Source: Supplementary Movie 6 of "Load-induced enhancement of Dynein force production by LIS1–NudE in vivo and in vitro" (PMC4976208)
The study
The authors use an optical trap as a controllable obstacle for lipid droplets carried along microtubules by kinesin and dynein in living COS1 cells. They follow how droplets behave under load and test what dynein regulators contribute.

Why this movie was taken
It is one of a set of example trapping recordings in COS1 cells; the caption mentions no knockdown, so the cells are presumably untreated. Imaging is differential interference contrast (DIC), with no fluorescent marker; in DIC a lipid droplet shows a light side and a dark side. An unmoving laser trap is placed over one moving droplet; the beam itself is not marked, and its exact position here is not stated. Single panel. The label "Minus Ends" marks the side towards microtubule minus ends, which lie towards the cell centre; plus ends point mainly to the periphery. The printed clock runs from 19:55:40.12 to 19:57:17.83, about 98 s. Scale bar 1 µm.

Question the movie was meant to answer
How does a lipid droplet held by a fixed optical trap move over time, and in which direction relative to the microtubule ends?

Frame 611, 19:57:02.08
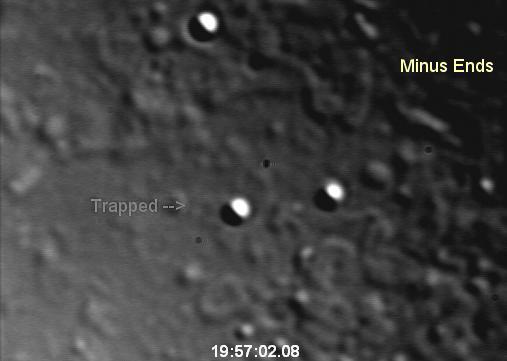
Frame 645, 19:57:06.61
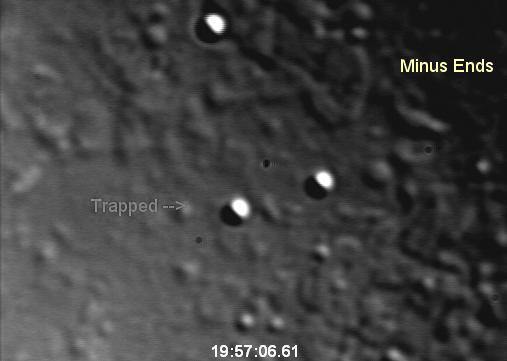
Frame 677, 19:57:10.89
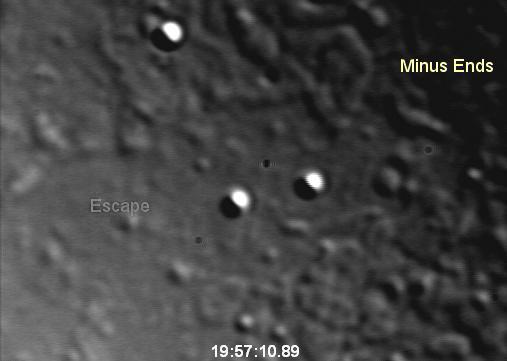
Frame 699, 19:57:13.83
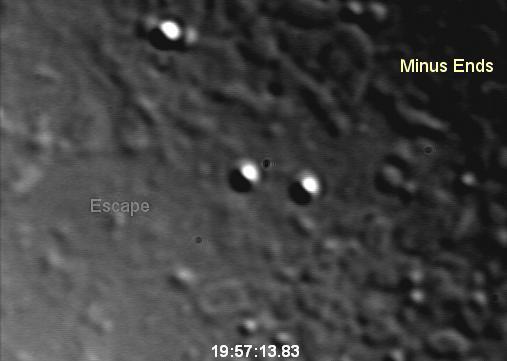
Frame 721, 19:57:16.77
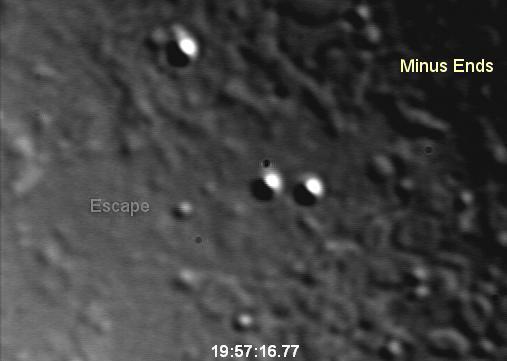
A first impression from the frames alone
The inner droplet makes its largest outward excursion just before and during the creep, stops as the trapped droplet breaks out, then turns inward. Frames: from about 19:57:04 to 19:57:12 the inner droplet shifts roughly 0.7 µm outward, starting some 3-4 s before the trapped droplet leaves its resting place. It stops near the break-out and then edges inward. Established: dynein held in place and walking toward the minus end pushes a free microtubule with its plus end leading, here outward. Inference: if both droplets touch one poorly anchored microtubule, dynein stalled in the trap could slide that filament outward and carry the inner droplet, and this would stop when the trapped droplet starts to travel. Separate kinesin activity is the simpler alternative.

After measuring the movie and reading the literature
Neighbouring droplet drifts outward before trapped droplet escapes
In one recording, a free fat droplet drifted about 0.7 micrometres outward just before its laser-trapped neighbour escaped, but a distant droplet ran further outward in the same seconds and the trapped one showed no rising pull when the drift began, so separate motor-driven movement is the likelier but unproven explanation.

First, what could not be tested: no microtubule is imaged in this movie, so whether a filament slid outward is unknown. The authors' tubulin movie was not seen, and my correlation test was too weak to find a coupling of the size needed.

What is seen is one event in one movie. The inner free droplet drifts about 0.67 µm towards the plus-end side between 19:57:04 and 19:57:12, starting 2.5-4 s before the trapped droplet creeps and stopping about 0.5 s before it breaks out. It turns inward only about 3.5 s after break-out. The run is unusual for this droplet: 0.68 µm against an earlier maximum of 0.43 µm. It is not stage drift, because fixed landmarks stay put and a nearby sphere moves the other way.

The first reader proposed that dynein stalled in the trap pushes a shared microtubule outward. The trapped droplet should then be loaded when the neighbour starts. It is not: mean displacement is 38 nm at 59-65 s and 34 nm at 65-68 s, while the neighbour reaches 0.14 µm/s. At 68-71.3 s the trapped droplet is displaced 174 nm on average and the neighbour slows. Against my reading, the neighbour makes one last outward step as displacement peaks. The first reader also missed the upper droplet about 6 µm away, which runs 1.39 µm outward in the same period. Outward motion then is not particular to the inner droplet.

Other movies give a mixed answer, and my first count was too favourable to chance. A neighbour run of at least 0.5 µm in the last 8 s before escape occurs in 3 of 4 other trap movies, but in only 3 of 18 neighbours. In s13 the inner neighbour runs 1.75 µm, with a single earlier window for comparison. In s6 a 0.97 µm run is ordinary for that droplet. In s9 one neighbour reaches 0.51 µm. In s8 none does. In s6 the trapped droplet also stays at rest during the neighbour's run. A shared cause other than sliding therefore remains open.

The source paper reports bidirectional droplets, plots trapped ones only in the figures opened (Figures 1 and 3, Supplementary Figure 1), and reports no obvious microtubule motion (Supplementary Note 5). A review proposes that cargo can ride moving microtubules, without this experiment.

Verdict: a true observation whose mechanism is unsupported. Separate motor activity, overlapping one escape, is the most likely account but is inferred. Labelled microtubules during a hold, with many neighbours counted, would decide it.

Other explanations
1. Dynein in the trap slides a shared, poorly anchored microtubule outward: about 6%. For: timing, sign, and the last outward step of I (-0.19 µm/s at 71.3-72 s) when T is most displaced (285 nm). Against: I moves at -0.14 µm/s at 65-68 s while T is at rest, and at only -0.04 µm/s at 68-71.3 s when T displacement averages 174 nm; T creeps mainly sideways (y -358 nm, x +30 nm at 72 s). In s6 T also stays at rest (frames 320-352) while the neighbour runs outward. Authors report no obvious microtubule motion (Supplementary Note 5). The deciding test, labelled microtubules during a hold, cannot be run here; a loose filament might move with less force than one pixel of displacement shows.
2. A shared local cause (several cargoes moving outward, or an indirect link to escape): about 15%. For: I and U overlap and both turn inward after about 75 s; s13 also has outward runs before escape. Against: background is still and the sphere moves the other way; nearest neighbour in s8 does nothing. Not tested with enough movies.
3. Stage or focus drift: about 2%; fixed landmarks and opposite motions speak against it.
4. Contact between T and I causing the late inward turn: about 2%; they are about 1.5 µm apart when I turns.

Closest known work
Nearest opened: PMC4976208 (source, passages read): same recordings; bidirectional droplets reported, microtubule motion argued against; neighbours not analysed.
PMC13015778 (passages read): hypothesis that cargo can be carried by moving microtubules; same idea, but from nuclei in neurons, with no neighbour of a trapped cargo in the passages read.
What is left as new: only the unexplained timing of one neighbour excursion.
Abstract openings only, not opened: PMC5954897 (random switching of opposing motors on phagosomes in vitro), PMC7759381 (outward co-movement of organelles and microtubules in frog egg extract), PMC3762337 (dynein slides antiparallel microtubules in vitro).

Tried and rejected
- My first repeat count (0 of 3 movies, nothing above 0.44 µm) was wrong in scope: it used net shifts, a failed attempt in s9 as the escape (true escape near frame 305), lost the s13 inner droplet and skipped s6. A check replaces it.
- Velocity cross-correlation before 60 s: null result, but the planted-signal check shows weak power; dropped as evidence.
- 'Inner droplet slows when load is greatest' holds for 68-71.3 s but not 71.3-72 s; narrowed.
- Seven of 18 other-movie neighbours exceed all their earlier windows in the last 8 s, but three have runs of 0.34 µm or less in s8 with 7 overlapping windows, two are in s13 with one window, two in s9. Too few independent windows for a chance estimate.
- Patch background tracking drifted in organelle-rich areas; replaced. First neighbour tracker failed in two movies. Linking may swap identities in crowds.
- Only every second frame of the main movie is available.

